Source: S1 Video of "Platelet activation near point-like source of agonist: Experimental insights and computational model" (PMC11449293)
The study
The authors release ADP, a platelet agonist, at one spot in a layer of living human platelets using a laser, record the cells' calcium signals, and compare them with a simple computational model of how a platelet population responds to an agonist that is unevenly distributed in space.

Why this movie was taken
It appears to be an example recording of the basic experiment; the file has no descriptive caption, so the donor and exact conditions are unsure. Platelets from healthy donors, in diluted plasma, are loaded with Fluo-4 (shown green, brighter when cytosolic calcium rises) and settle in a well containing caged ADP (0.375 mM). In the described protocol, after about a minute of rest, a 355 nm laser (200 ms, spot about 80 µm) uncages ADP in the central region of the frame. Widefield fluorescence, 10X objective, single panel. Recordings were made at 3 frames per second for about 3 to 4 min; this file's playback timing is not stated. No clock or scale bar is visible in the first and last frames.

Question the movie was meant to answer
Does platelet calcium fluorescence change after local ADP release, and if so, when and where in the field?

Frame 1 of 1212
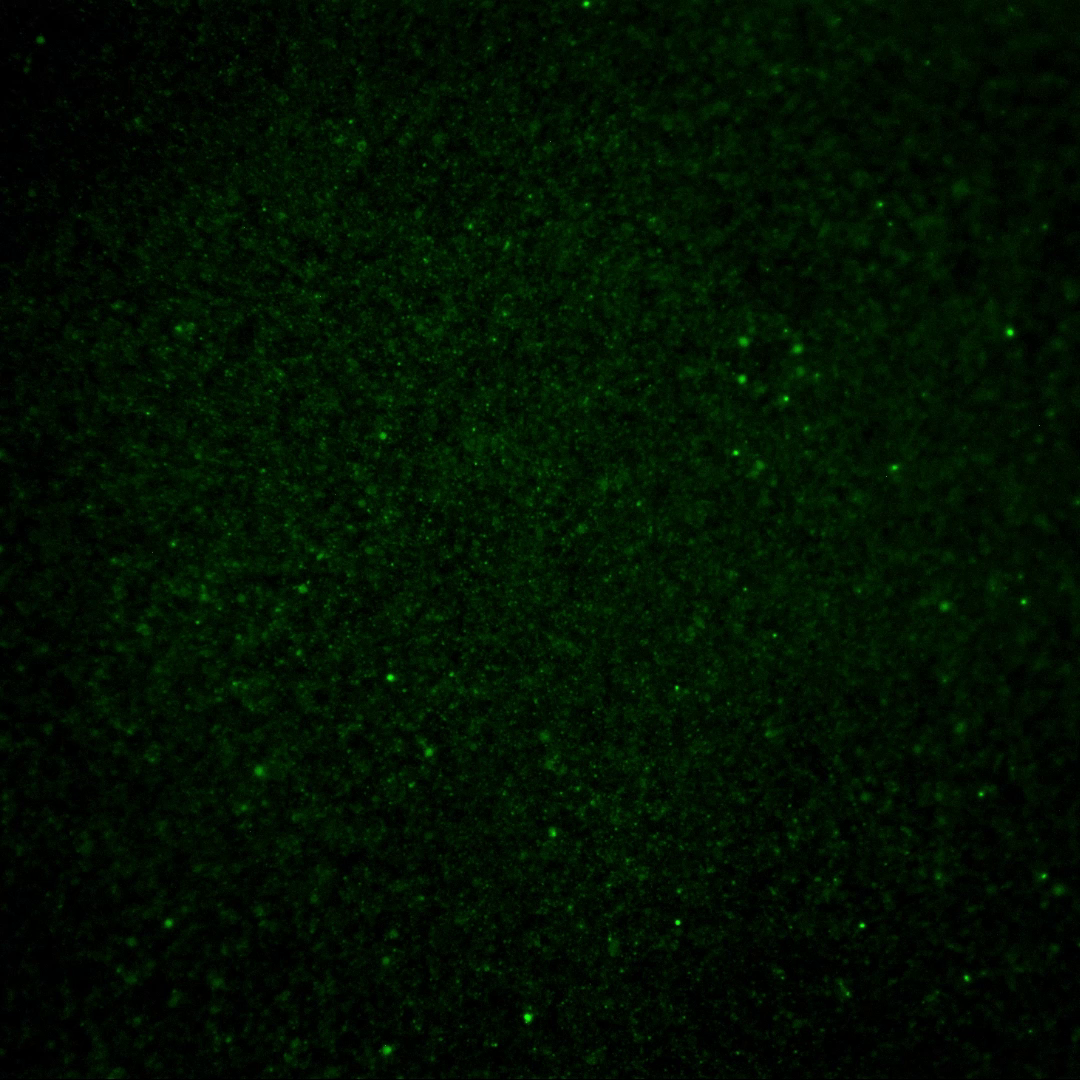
Thousands of human platelets, anucleate cells 2-3 µm across, have settled in diluted plasma, each reporting its own cytosolic calcium through Fluo-4. From other work, a resting platelet holds calcium near 100 nM by pumping it out across the plasma membrane and into the dense tubular system. ADP changes this through two receptors: P2Y1 acts through Gq and phospholipase C to make IP3, which opens store channels and draws in store-operated entry, while P2Y12 acts through Gi to lower cAMP and sustain activation. Activated platelets can secrete more ADP and thromboxane, so the experiment asks whether a brief central release of ADP stays a local, diffusion-limited stimulus or is passed on by the cells.

At present the population looks quiescent. Most platelets are faint specks of low Fluo-4 signal, and the central region where ADP should be freed stands out no more than its surroundings; the dimmer margins probably reflect uneven illumination or focus. A few scattered cells or clusters are much brighter. These could be platelets already activated by handling or surface contact, spontaneously spiking, small aggregates, or heavily dye-loaded cells; one frame cannot separate these, because Fluo-4 is not ratiometric. This is the baseline against which any response must be judged.

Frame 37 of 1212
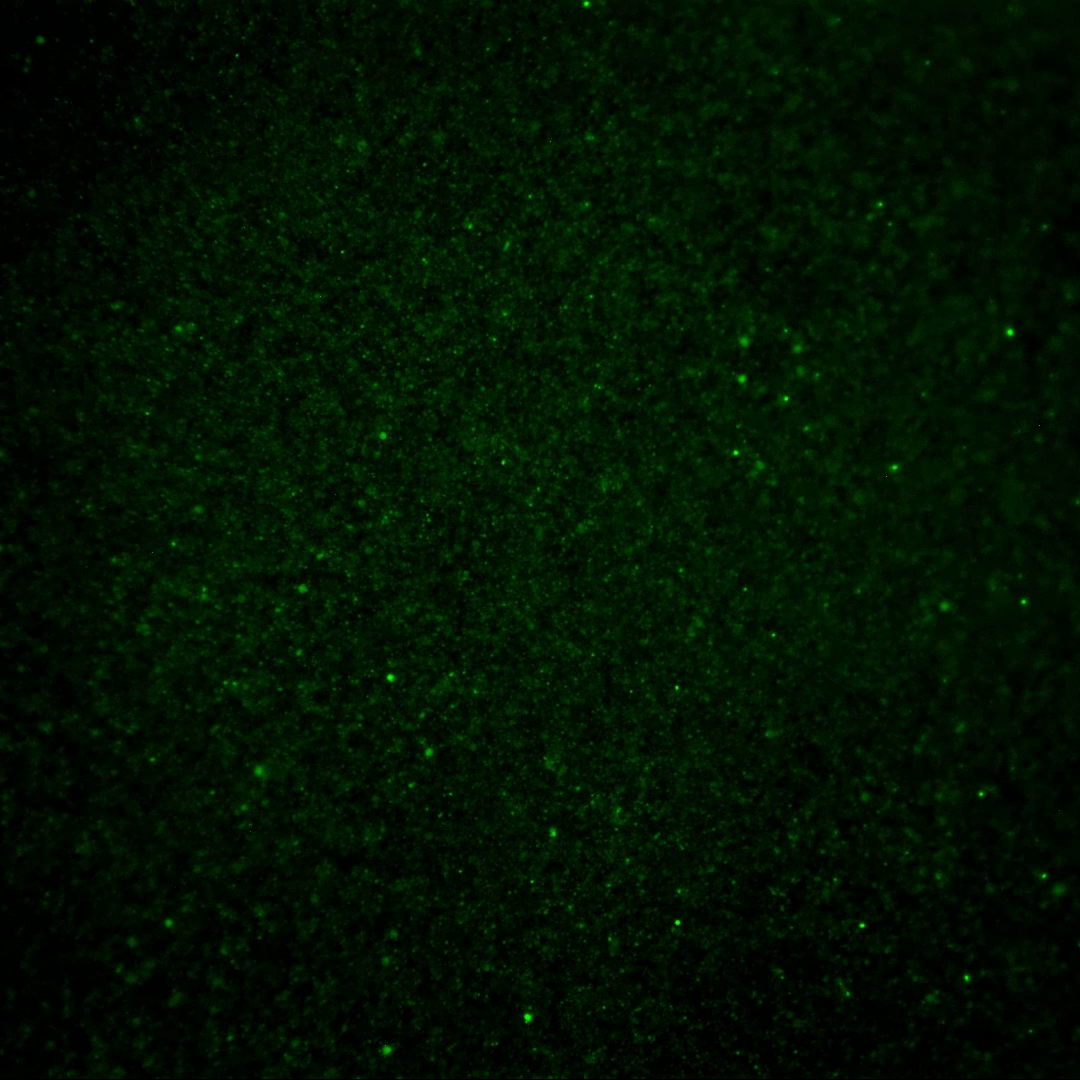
The platelet layer is still at rest, with no coordinated Fluo-4 rise in the central release zone and no front spreading from it, so ADP has probably not yet been freed. This continues the baseline.

Individual cells are less uniform than the population. A few small specks brighten or fade on their own while their neighbours stay dim, and one cell in the ring-like cluster loses signal. Isolated calcium spikes could do this: in other work, resting platelets show occasional stochastic IP3-driven release, cleared by SERCA and plasma-membrane pumps. Slight movement through focus is an equally good explanation for the blurred cells.

Most of the brightest cells keep both position and brightness throughout, which makes brief spiking less likely for them and favours heavy dye loading, damage or sustained prior activation. They do not appear to be recruiting neighbours, so any ADP they leak is probably too little to activate the layer.

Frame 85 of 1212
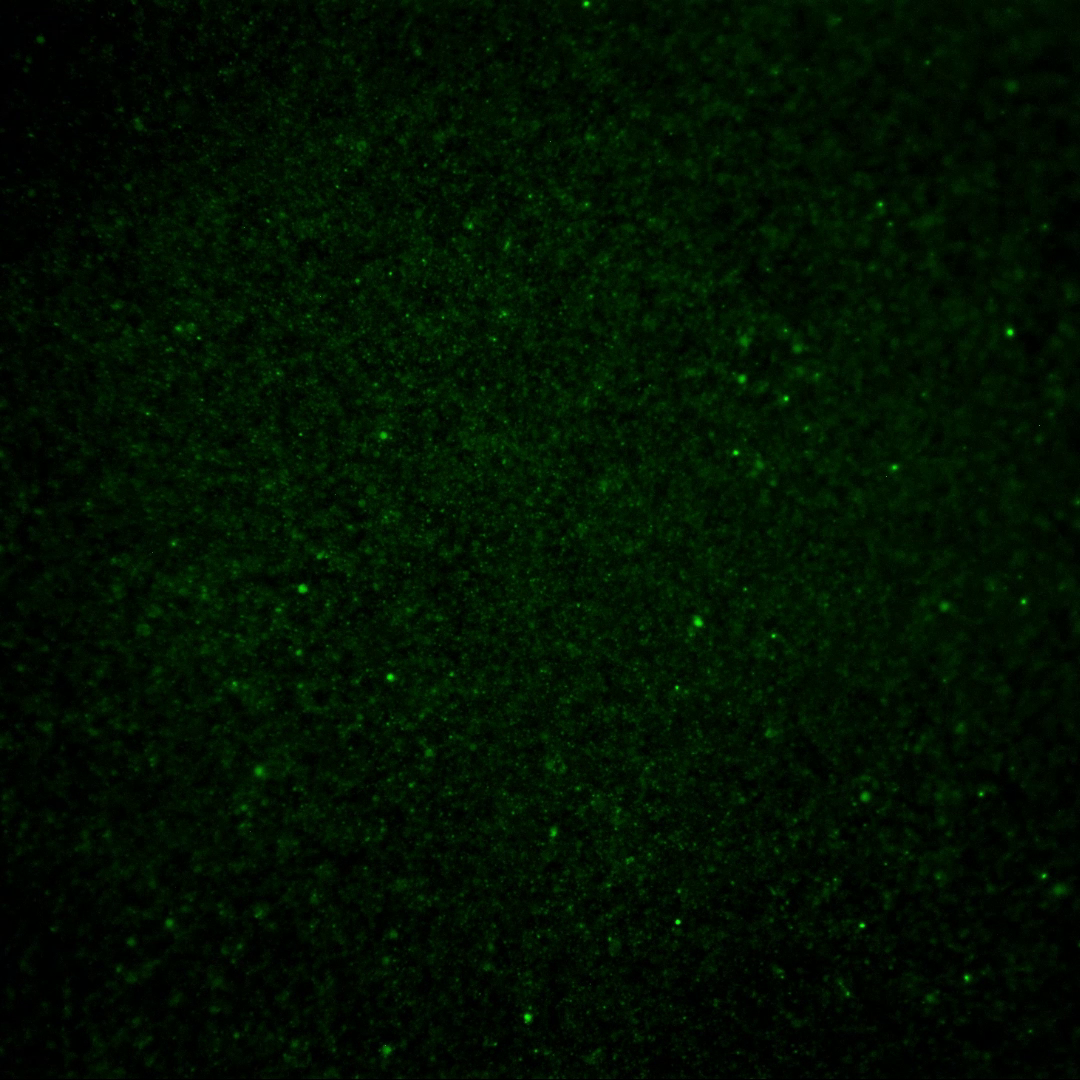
The layer as a whole is still resting, but one small group of platelets away from the centre has just raised its calcium sharply. It sat as a faint smudge through most of this interval, then became one of the brightest objects in the field within the last eight frames. A signal that switches on in place fits IP3-driven store release better than dye loading, probably in a small aggregate whose members share stimuli, though a bright cell drifting into focus there is possible. Its neighbours stay dim and the central zone is unchanged, so this is probably spontaneous rather than a response to uncaged ADP.

Elsewhere, one bright cell on the far side of the centre gains Fluo-4 signal, while a cell in the ring-like cluster and another below the centre fade. These uncoordinated rises and falls suggest that some bright cells have changing calcium, so the bright population is more mixed than persistent loading or damage alone would explain.

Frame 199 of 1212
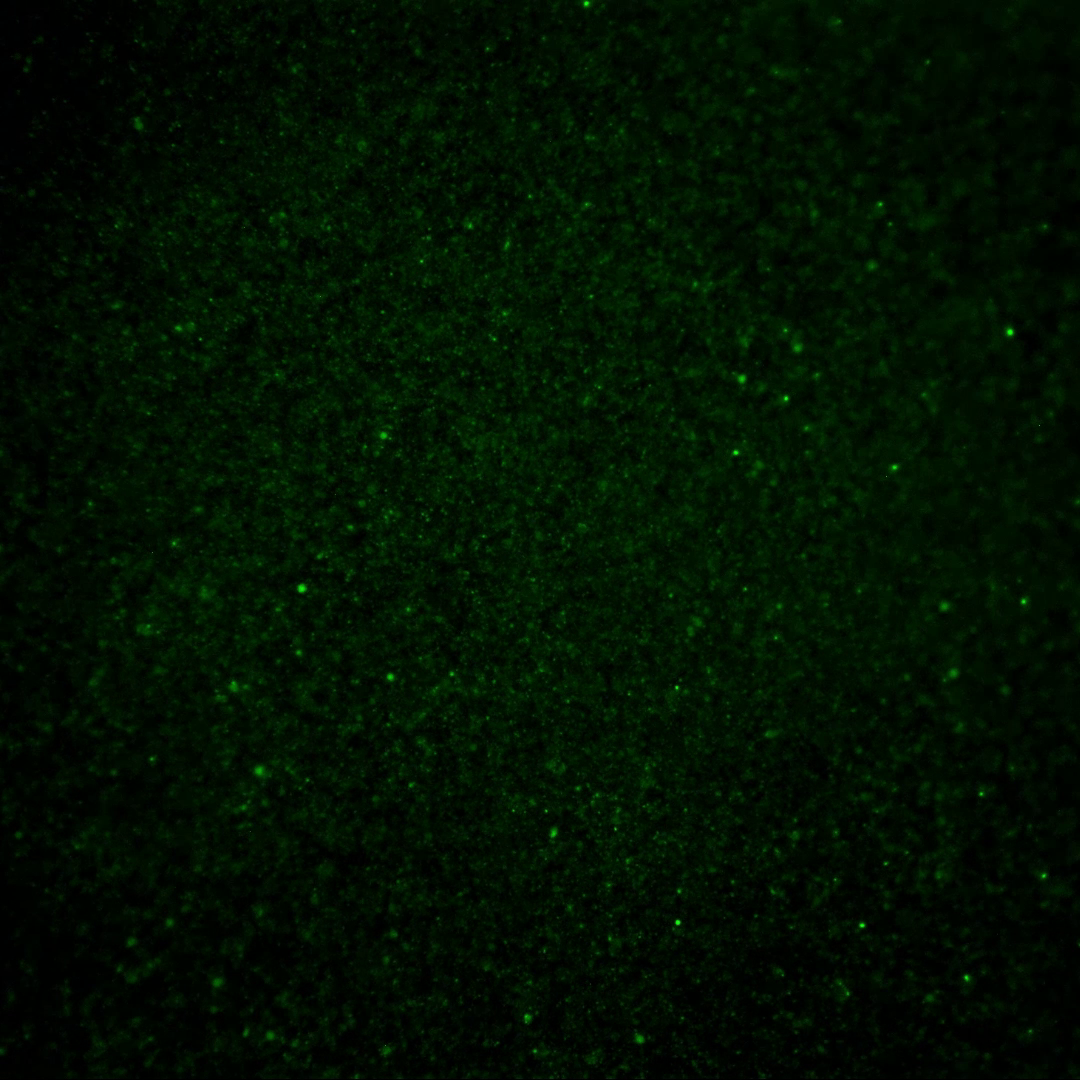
The small aggregate that switched on just before this interval has now brought its calcium back down, completing a transient. Its Fluo-4 signal falls to about half by frame 148 and is near its earlier faint smudge by 199, without leaving its place. A rise within eight frames followed by a fall over roughly a hundred fits rapid IP3-driven store release, then slower clearance by SERCA and plasma-membrane pumps. This weakens the focus-drift explanation, though dye loss from a damaged cell remains possible.

A second aggregate near the upper-left edge runs the same course: it rises between about frames 88 and 100 and has lost most of its signal by 199. The bright cell left of centre meanwhile dips and rises again, so bleaching alone cannot explain the falls. Two bright cells near the lower margin behave differently, fading slowly and steadily since the movie began, which could be slow clearance, dye leak or bleaching.

The two fast transients begin within about a dozen frames of each other but far apart, and the platelets around and between them never brighten in step. Independent firing explains them best. The central zone shows no sustained, coordinated rise, so the layer still appears to be at baseline, before any effective ADP release.

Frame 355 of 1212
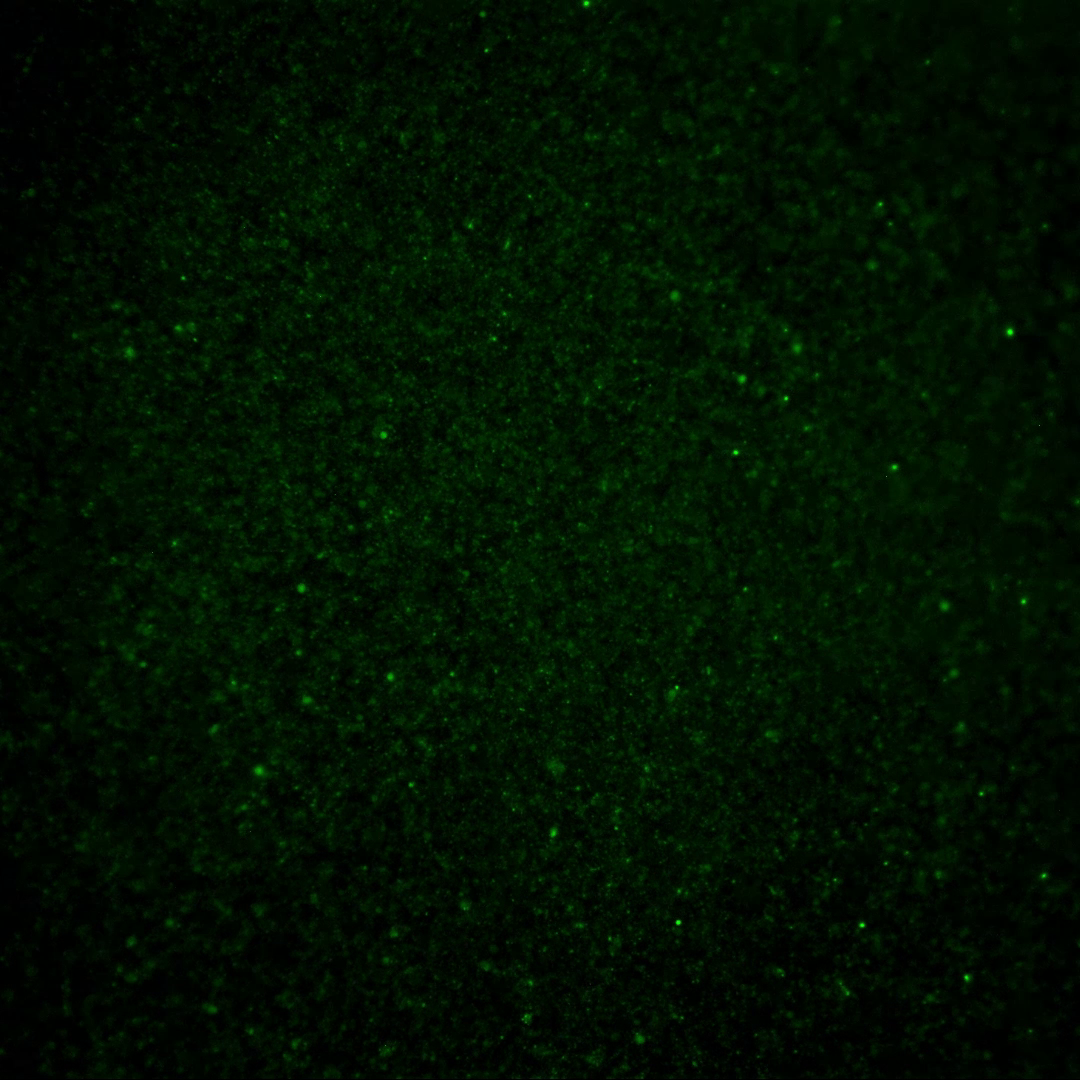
Single platelets or small aggregates are firing calcium transients one after another, while the layer around them stays at rest. Near the lower left of the central region, one group gains Fluo-4 signal by frame 225 and fades only slowly. Two more, above and below on the far side of the centre, switch on by frame 251. The lower one, beside a steady bright speck, peaks around frames 251-277 and has largely faded by 355, while the upper one stays raised.

Each rise is fast and each decline slower or incomplete, as in the earlier aggregate. This again suggests IP3-driven release followed by pumping, with store-operated entry perhaps prolonging the slower ones. The long-bright cell left of centre also dims from about frame 251, so its high signal was not permanent.

The onsets are staggered and far apart, with quiet platelets between them, which argues against a common ADP pulse or a relayed wave. The centre shows no coordinated rise, so spontaneous activity remains the best reading.

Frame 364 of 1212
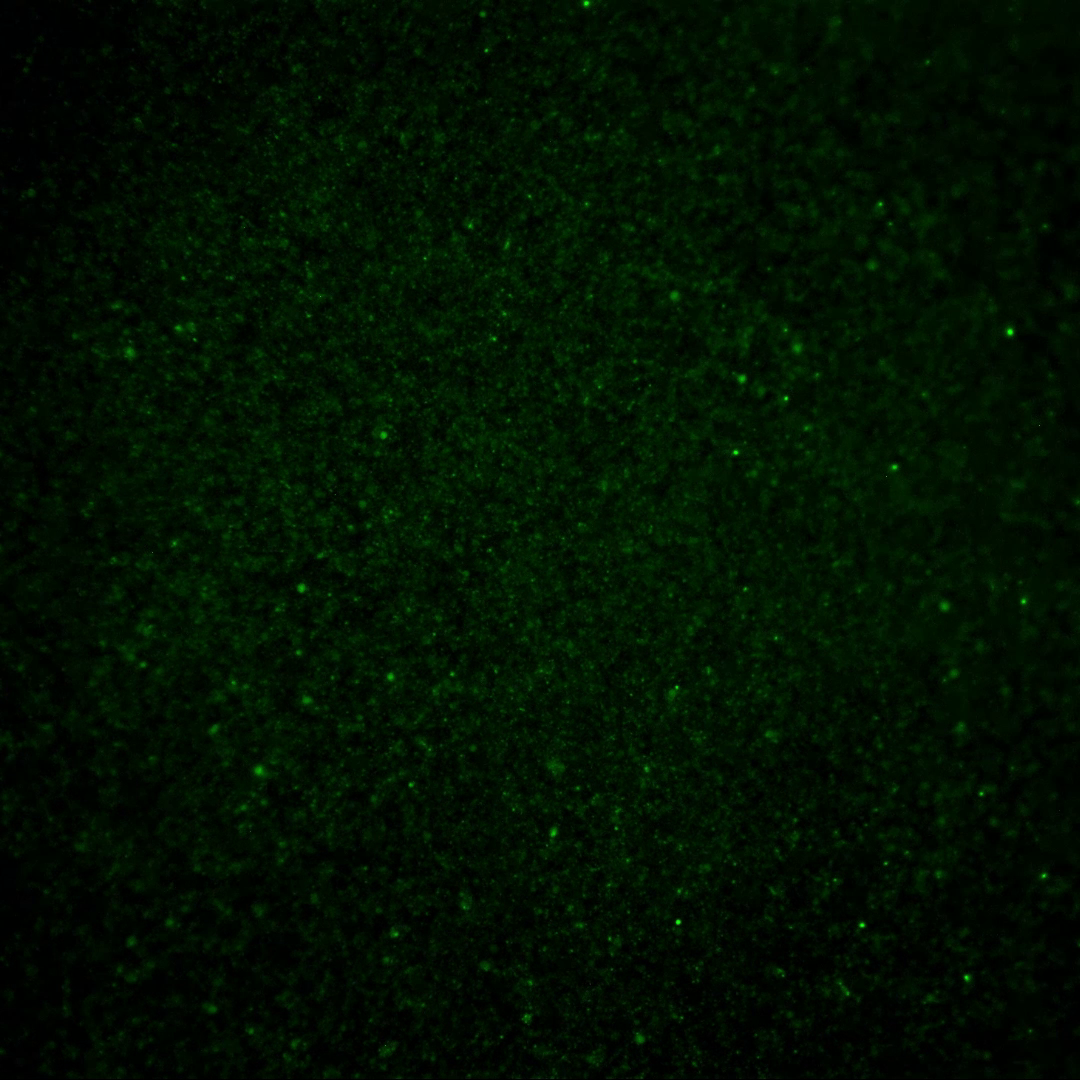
The platelet layer stays at rest over these nine frames, with no coordinated Fluo-4 rise in the central zone and no calcium front moving outward. The finely speckled background there varies only about as much as it flickers from frame to frame, so it cannot be read as the start of a response.

The bright platelets and small aggregates hold their signal, including the lower-left group and the upper one beyond the centre that switched on earlier. Their calcium is therefore falling too slowly to see over this interval, which fits continued store-operated entry nearly balancing the pumps, though heavy dye loading or damage could also keep a cell bright.

In other work, P2Y1 raises platelet calcium within seconds of ADP arriving. The quiet centre thus suggests that ADP has not yet been freed, or was freed so recently that the cells have not had time to respond.

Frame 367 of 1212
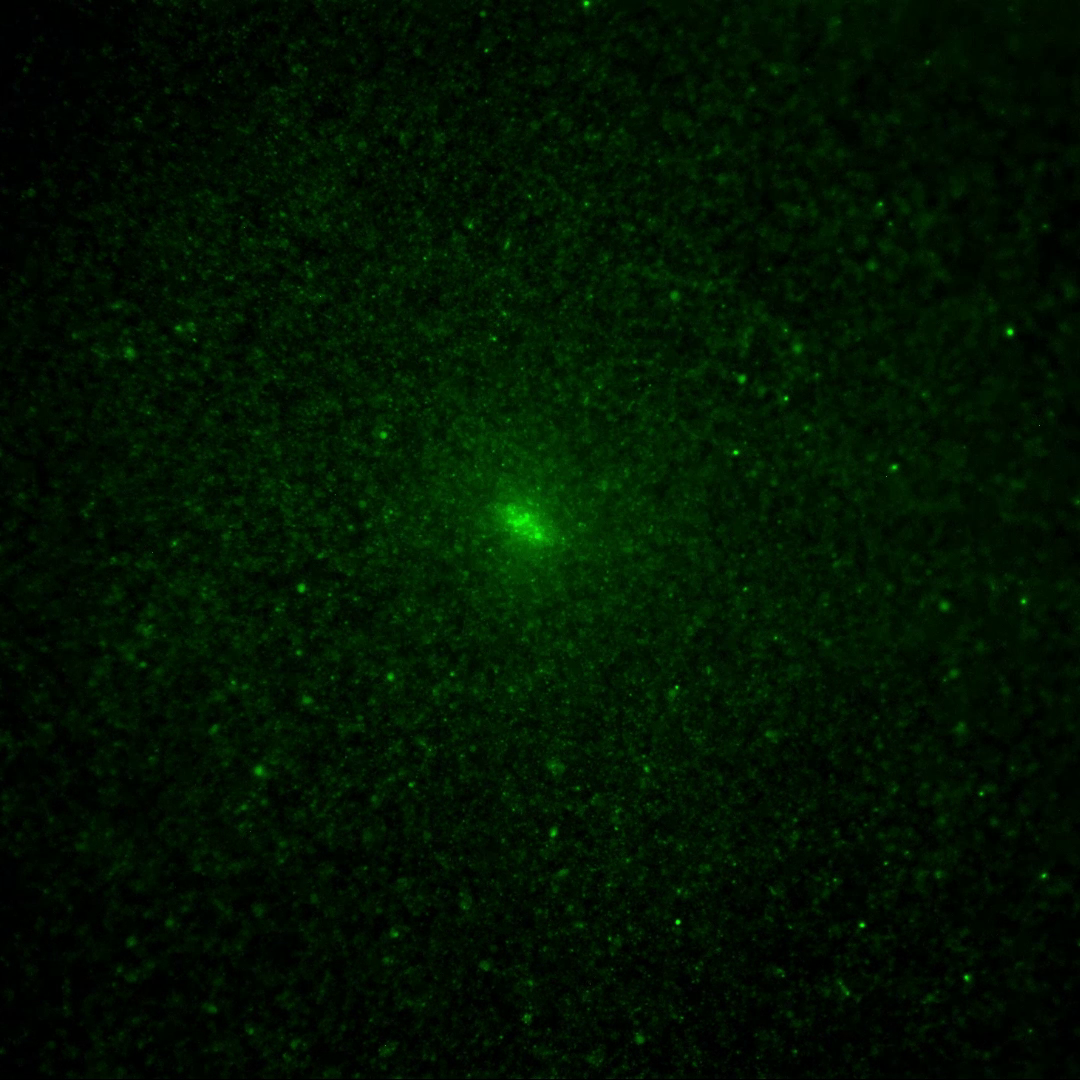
ADP is probably being uncaged now: a compact, elongated patch of platelets at the centre lights up between frames 364 and 366, ending the baseline. The patch still shines in frame 367, with a smooth halo several patch-widths across, while platelets farther out and the long-bright aggregates are unchanged.

This flash is probably not yet a calcium response. The 355 nm pulse should itself excite Fluo-4, platelet autofluorescence and perhaps plasma, with out-of-focus or scattered light making the halo. If the patch is the roughly 80 µm laser spot, ADP diffusing at a few hundred µm² per second could not have filled so wide a halo in under a second. P2Y1 signalling also needs time to make IP3 and empty stores. A very fast rise inside the spot, or direct light damage to those cells, remains possible.

If the flash is laser light, it should vanish with the pulse; Fluo-4 signal that persists or grows cell by cell would report calcium. The earlier inference that ADP had not been freed by frame 364 now looks sound.

